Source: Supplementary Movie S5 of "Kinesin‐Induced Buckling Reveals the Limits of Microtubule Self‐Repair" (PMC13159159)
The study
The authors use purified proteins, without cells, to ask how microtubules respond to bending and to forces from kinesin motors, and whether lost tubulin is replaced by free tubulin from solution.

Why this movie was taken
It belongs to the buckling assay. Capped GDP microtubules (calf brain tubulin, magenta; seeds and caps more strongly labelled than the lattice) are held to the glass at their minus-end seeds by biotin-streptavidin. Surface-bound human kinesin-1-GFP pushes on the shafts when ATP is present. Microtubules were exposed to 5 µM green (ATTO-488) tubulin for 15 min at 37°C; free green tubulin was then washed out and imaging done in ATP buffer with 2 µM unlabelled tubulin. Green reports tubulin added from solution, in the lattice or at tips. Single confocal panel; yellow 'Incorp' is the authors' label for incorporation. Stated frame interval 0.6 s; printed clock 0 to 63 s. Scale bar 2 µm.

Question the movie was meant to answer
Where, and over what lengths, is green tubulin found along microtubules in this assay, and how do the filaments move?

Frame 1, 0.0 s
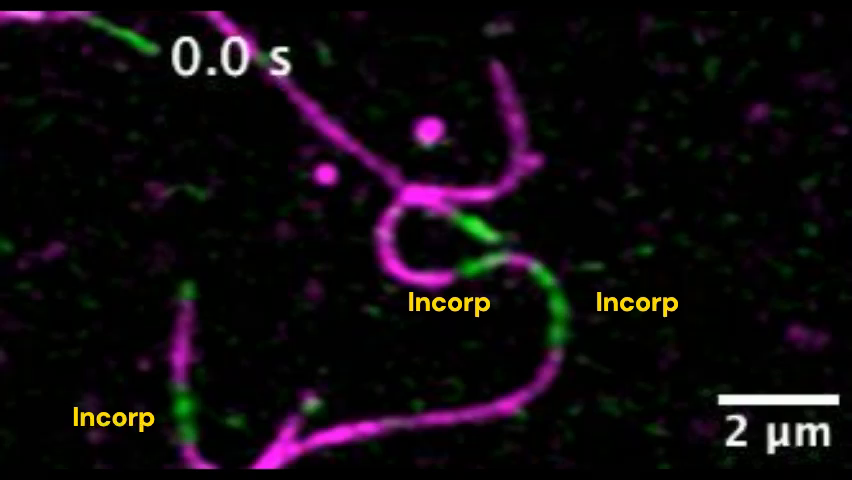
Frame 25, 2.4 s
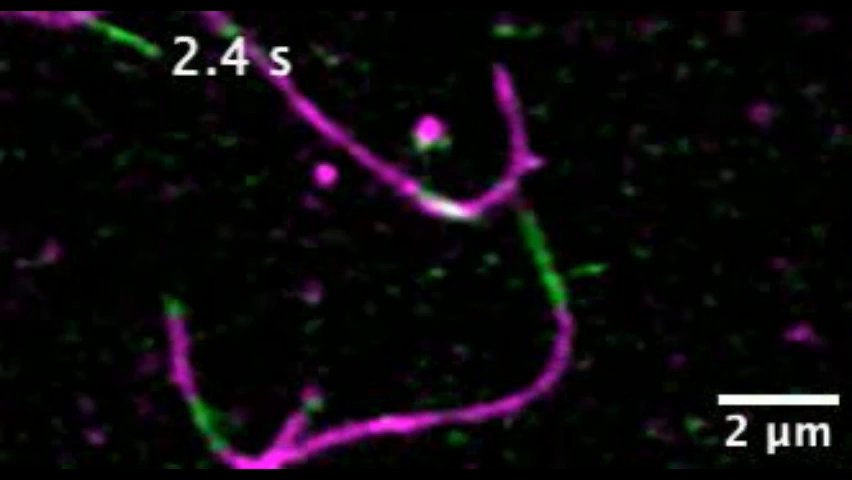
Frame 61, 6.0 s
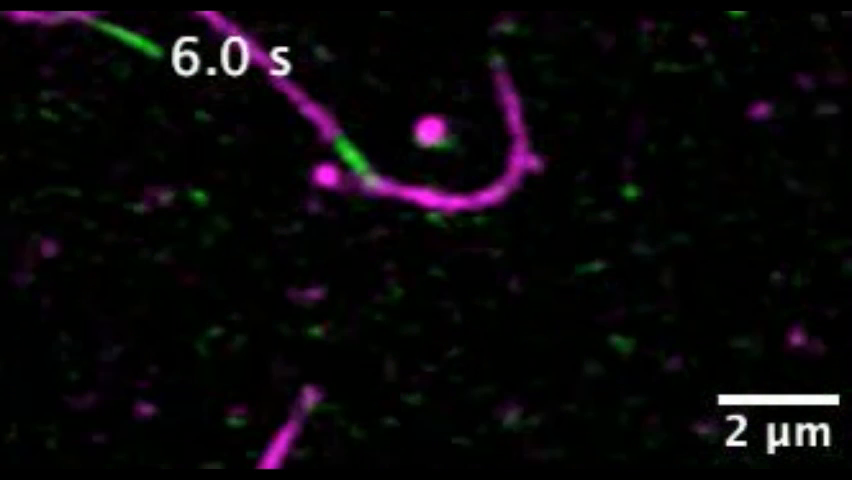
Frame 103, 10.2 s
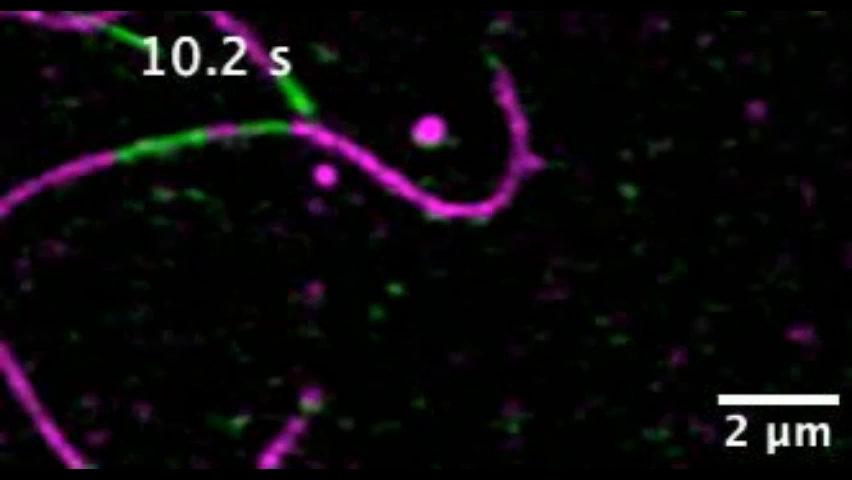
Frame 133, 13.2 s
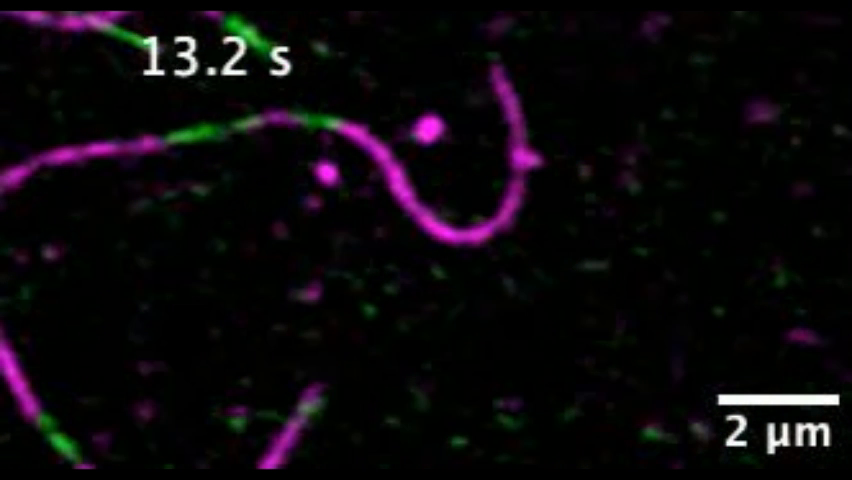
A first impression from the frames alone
Internal stretches look like nearly complete wall replacement over about a micrometre, yet carry load. Seen: original tubulin signal is nearly absent in the 0.7–1.5 µm stretches, borders are fairly abrupt, and the stretches survive lift-off, re-landing, sudden relaxation and a fast burst without visible separation. Known: dimer-by-dimer repair of a local defect would usually leave mixed old and new signal. Inference: either nearly all protofilaments were exchanged while the tube stayed joined, or it broke, regrew and rejoined. The right-hand microtubule offers an internal reference: if its nearly 3 µm end segment is pure growth, it shows the brightness of a complete new wall.

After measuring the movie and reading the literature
New-tubulin stretches look like almost complete microtubule wall
On one motor-driven microtubule, three of three internal stretches (0.6–1.5 µm) have about as much new tubulin, and as little old tubulin, as a freshly grown tip, and the filament stays in one piece; how the wall was renewed was not filmed.

The deciding test could not be run: labelling was not filmed, so whether the wall was exchanged in place or broken and rejoined is inference. What is seen is narrower: on one microtubule, three of three internal green stretches look like almost pure new wall.

A microtubule repaired dimer by dimer should carry old and new tubulin side by side. I traced the shaft through 64 images, straightened it and averaged it in lattice coordinates. The stretches measure 0.64, 1.48 and 0.83 µm; the third rests on nine images. Old-tubulin signal is about 9-13% of the neighbouring lattice in the first two. The reference is the green end of one neighbouring microtubule, pure for only 0.75 µm and mixed beyond that. Against it, the stretches have 85-110% of the green and no measurable excess of old signal. The mixed part shows that partial replacement would have been visible.

Some measurements point the other way. The longest stretch reaches only 86% in the matched window, its residual red drifts with time and one border of its neighbour is broad, and clipped background could hide about one protofilament's worth.

Other movies support this only weakly. In the looping movie the green is partly saturated. In the gliding movie one stretch loses most old signal, but its green is about 70% of tip growth.

I favour in-place exchange (about 50%) over break, regrowth and joining (about 35%). A half-micrometre island of old lattice sits between two green stretches; cut free on both sides, it should have vanished quickly. Against this, replacing every protofilament leaves little to hold the tube together meanwhile, and these filaments break often even with free tubulin.

'Carries load' is only modestly tested. New-stretch interiors bent to about 1.2 per µm, old lattice to 2.2; the paper's median at breakage is 1.71. Only the island and its border reached about 1.7, in a few images with a crossing filament.

The paper already normalises incorporation to tip growth and plots lateral replacement: buckling median about 45%, two events just above 90%, gliding up to about 86%. This movie's stretches fit that upper tail. In passages read it does not single them out or discuss rejoining; several figures were not opened as images. Micrometre-long stretches under kinesin were reported earlier (PMC7611741). The observation is real and largely already plotted; the remaining question is whether some counted repair is rejoining.

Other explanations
1. Complete break, regrowth and end-to-end joining, about 35%. For: gives a full new wall and sharp borders directly; buckling filaments break in 5 µM tubulin (paper text); ends grow green; a bright internal old-tubulin segment at 12-13 µm could be an internal seed or cap (saturated, identity unresolved). Against: several joins on one shaft, shrinkage of exposed GDP ends must stop, and the short island must survive.
2. Partial-wall repair made to look complete by display clipping, about 13%. For: clipped background; S2 at ~86% in the matched window; S4 stretch at ~70%. Against: unsaturated green at tip level in S1 and S3; the same measure detects mixed lattice.
3. Overlying filament, codec or bleed-through, about 2%. Against: stretches stay fixed in the lattice through ~38 s, and overlap would add old signal, not remove it.
Dropped as evidence for joining: flank brightness differs, but the ratio falls from ~0.9 to ~0.75 over time.

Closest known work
Nearest: PMC13159159 (source paper, opened): same assay and tip normalisation, near-complete values plotted as the upper tail. Left as new: only a stretch-by-stretch check that old signal is also at tip level, on 1 microtubule, and the unaddressed joining alternative.
PMC7611741 (opened, passages): micrometre-long green stretches in kinesin-1 gliding and motility assays, green/red only sometimes anticorrelated. Same phenomenon; no near-complete wall claim in the passages read.
PMC13345139 (opened, passages): CLASP2 favours complete repair of large kinesin damage. Differs: CLASP-aided.
PMC7280784 (abstract only): CLASP and local lattice repair.
PMC4999061 (abstract only): end-to-end annealing of taxol-stabilised microtubules; shows joining is known; differs in stabilised lattice and no motors.

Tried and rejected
Duplicate-frame check: only ~106 recorded images exist; duplicates not counted. Flank brightness step as proof of two joined filaments: rejected, ratio drifts. Bright 1 µm internal segment as a 40%-labelled seed or cap: undecidable, its centre pixels saturate. Whole right-hand end as pure-growth reference: rejected, ~0.75 µm is pure. Stiffness of new against old lattice: not testable here, bending is confounded with distance from the anchor and a crossing filament. Strength claim: only modestly tested; new-stretch interiors stay at or below ~1.2/µm, under the paper's 1.71/µm median at breakage; only the island and border reached ~1.7. S6 equality with tip growth: not usable as a firm repeat because of saturation.

